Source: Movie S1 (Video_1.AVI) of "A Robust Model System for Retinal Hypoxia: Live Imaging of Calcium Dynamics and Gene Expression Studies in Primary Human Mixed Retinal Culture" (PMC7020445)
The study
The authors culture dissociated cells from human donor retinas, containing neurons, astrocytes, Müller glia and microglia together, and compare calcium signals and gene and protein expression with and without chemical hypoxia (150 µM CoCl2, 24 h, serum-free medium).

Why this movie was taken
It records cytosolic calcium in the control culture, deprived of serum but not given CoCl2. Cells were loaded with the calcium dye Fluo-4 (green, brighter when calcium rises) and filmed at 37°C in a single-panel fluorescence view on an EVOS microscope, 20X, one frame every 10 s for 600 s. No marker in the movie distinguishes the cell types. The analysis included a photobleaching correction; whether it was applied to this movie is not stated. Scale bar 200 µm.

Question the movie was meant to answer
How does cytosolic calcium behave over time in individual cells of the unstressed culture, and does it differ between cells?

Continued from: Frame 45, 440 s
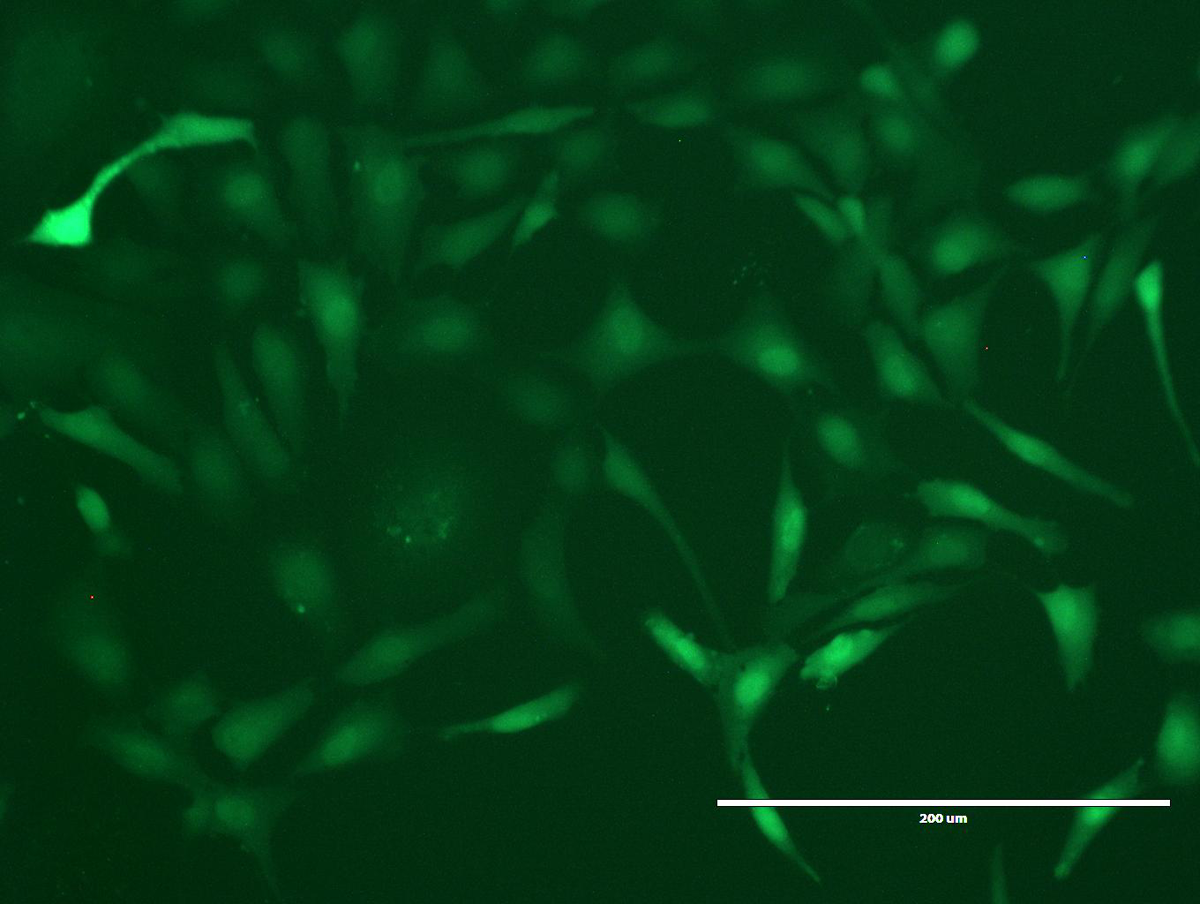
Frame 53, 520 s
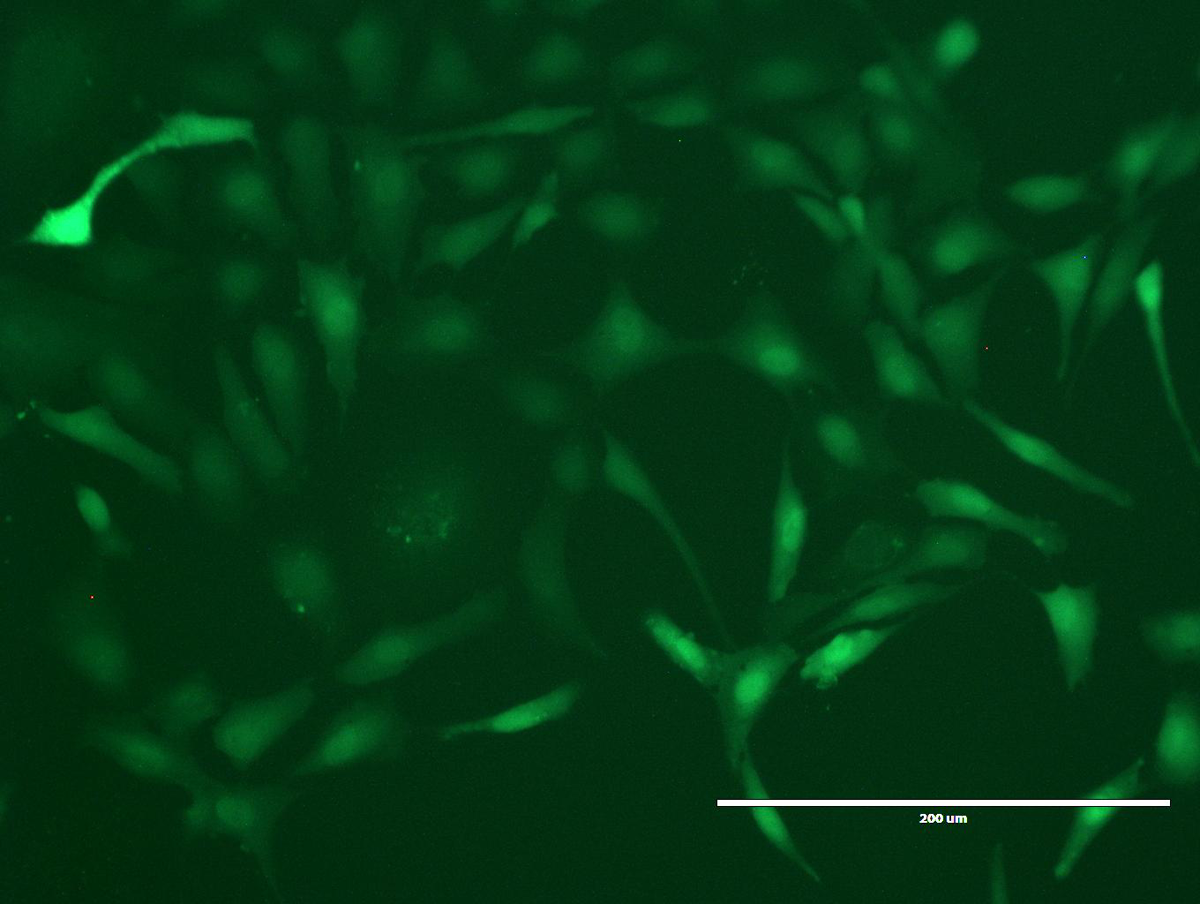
The jagged-edged cell stirs again after about five minutes without a surge. Its Fluo-4 signal rises by about a fifth at 450–460 s, over the nucleus and the whole cell body, then falls by 490 s to slightly below its previous level. The event is far smaller than its early burst, but its source can evidently still release or admit calcium. The low amplitude could mean partly filled stores or a weak stimulus; the movie cannot separate these. No neighbour surges with it.

The wedge-shaped cell makes another small rise near 500 s, while the tail-like cell of the branched cluster loses what it had gained. The broad cell beside the star-shaped cell flickers only faintly. In the small flat cell with perinuclear puncta, any remaining pulses are close to the noise, and the nucleus does not darken steadily against the cytoplasm.

Most cells lose only about 4% of their signal over these 80 s, much less than early in the recording, so large clearance events are largely over and bleaching or dye leak could account for the remainder. The star-shaped cell and its process-linked neighbour fade slowly with the rest, and their contact does not visibly carry a calcium signal here.

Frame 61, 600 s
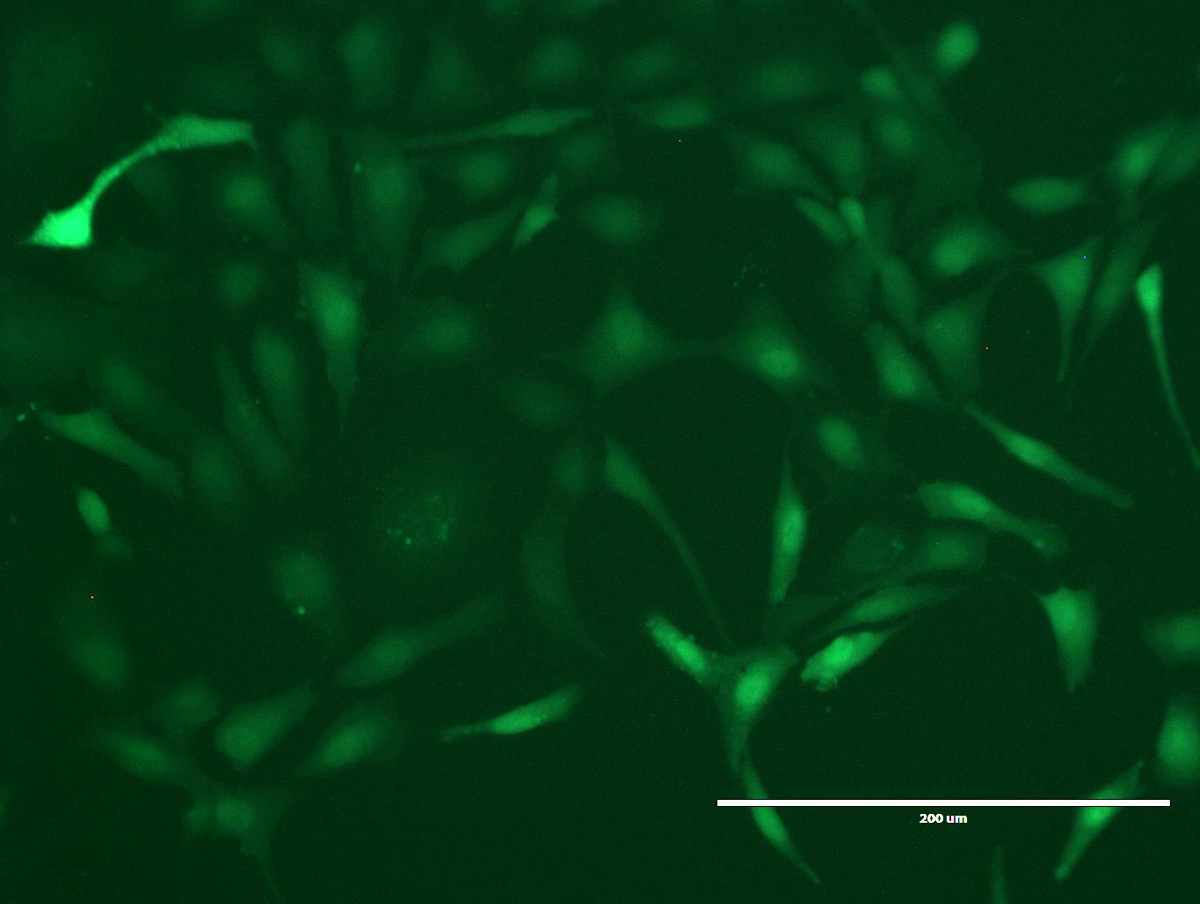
The culture ends the recording with only small, scattered calcium signals. A cell beside the crowded cluster brightens by up to a fifth at 560–570 s and falls back by 590 s, and an angular cell below the long bright-tipped cell rises by a similar amount at 580–590 s. Both changes span the cell body and last two or three frames, so they are more than flicker, although they are far weaker than the early events. The jagged-edged cell makes no new surge, and the small flat cell with perinuclear puncta shows no clear pulse.

The long bright-tipped cell is still the brightest, but its tip saturates the detector throughout, so its apparent steadiness says nothing about calcium. Its unsaturated process rose until about 250–290 s and has since declined, which hints at slow activity hidden at the tip.

Over ten minutes the typical cell lost over half of its Fluo-4 signal, probably through calcium clearance early and mainly bleaching or dye leak later. Rises occurred throughout but were largest and most frequent in the first minutes, perhaps because handling or the start of illumination provoked them. No wave spread across the sheet. Which retinal cell types responded remains unknown, and brief neuronal spikes could have been missed.

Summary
Each cell sets its cytosolic calcium by balancing entry and store release against pumping, and here the cells did so mostly independently. The first minute was busiest: within 30 s, 22 of 62 sampled cells brightened and 20 dimmed by more than 10%. The largest event was in the jagged-edged cell, which crept up until 50 s, surged at 60 s, peaked again, lower each time, at 80 and 100 s, and was quiet by 150 s; it made one small rise at 450–460 s. The star-shaped cell rose slowly to 80 s and was back at its starting level by 160 s. The small flat cell with perinuclear puncta gave repeated brief pulses until about 350 s, and the broad cell between the jagged-edged and star-shaped cells peaked at 220, 270 and 340 s. The slender spindle fired at 240 s, then fell below its earlier plateau. Later events were smaller but did not stop. IP3-driven store release followed by pumping would fit, but was not tested. The typical cell lost over half of its signal by 600 s, which probably includes bleaching. No wave crossed the culture.

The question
The movie answers this partly. In this probable control culture, calcium fluctuates, and cells differ in pattern: a damped burst (jagged-edged cell), a slow single transient (star-shaped cell), repeated brief pulses (small flat cell), slow irregular oscillation (broad cell), decline from a high start (many cells), or only smooth fading. Opposite changes in nearby cells, best seen in the first minute, cannot all be bleaching or focus. The movie does not show whether resting calcium differs, because Fluo-4 brightness also depends on loading and thickness, and the brightest cells are clipped. It cannot assign behaviour to neurons or glia, or resolve spikes and rhythms faster than about 20 s. The hypoxia movie has repeated frames and no usable clock, so what CoCl2 changes cannot be read from the pair.

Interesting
1. About two-fifths of cells rose in the first 10 s, many others fell from a high start, and events then shrank. Handling may have released ATP, which triggers IP3-driven store release in cultured human astrocytes (PMC5601250), or the excitation light may have acted directly, since blue light alters calcium signals in cultured Müller glia (PMC13665424). I am fairly sure of the early activity, less of the cause. Test it with a longer rest before filming, varied light doses, and apyrase or P2Y receptor blockers.

2. Neighbouring cells kept different rhythms: peaks about 20 s apart in the jagged-edged cell, pulses often 40 s apart in the small flat cell, and 50–70 s apart in the broad cell. This suggests weak coupling and cell-specific store refilling. The peaks are clear, but the shortest spacing is at the sampling limit and the mechanism is a guess. Test it with faster imaging, calcium-free medium, store depletion and gap-junction blockers.

3. The short cell in the branched cluster ended about 10% brighter than it began, after a peak at 310 s, while the typical cell lost over half of its signal. Its outline was ragged from the start and did not become more so. Sustained calcium entry is possible, as is unusual dye retention, so confidence in the cause is low. Test it with a ratiometric dye and propidium iodide.

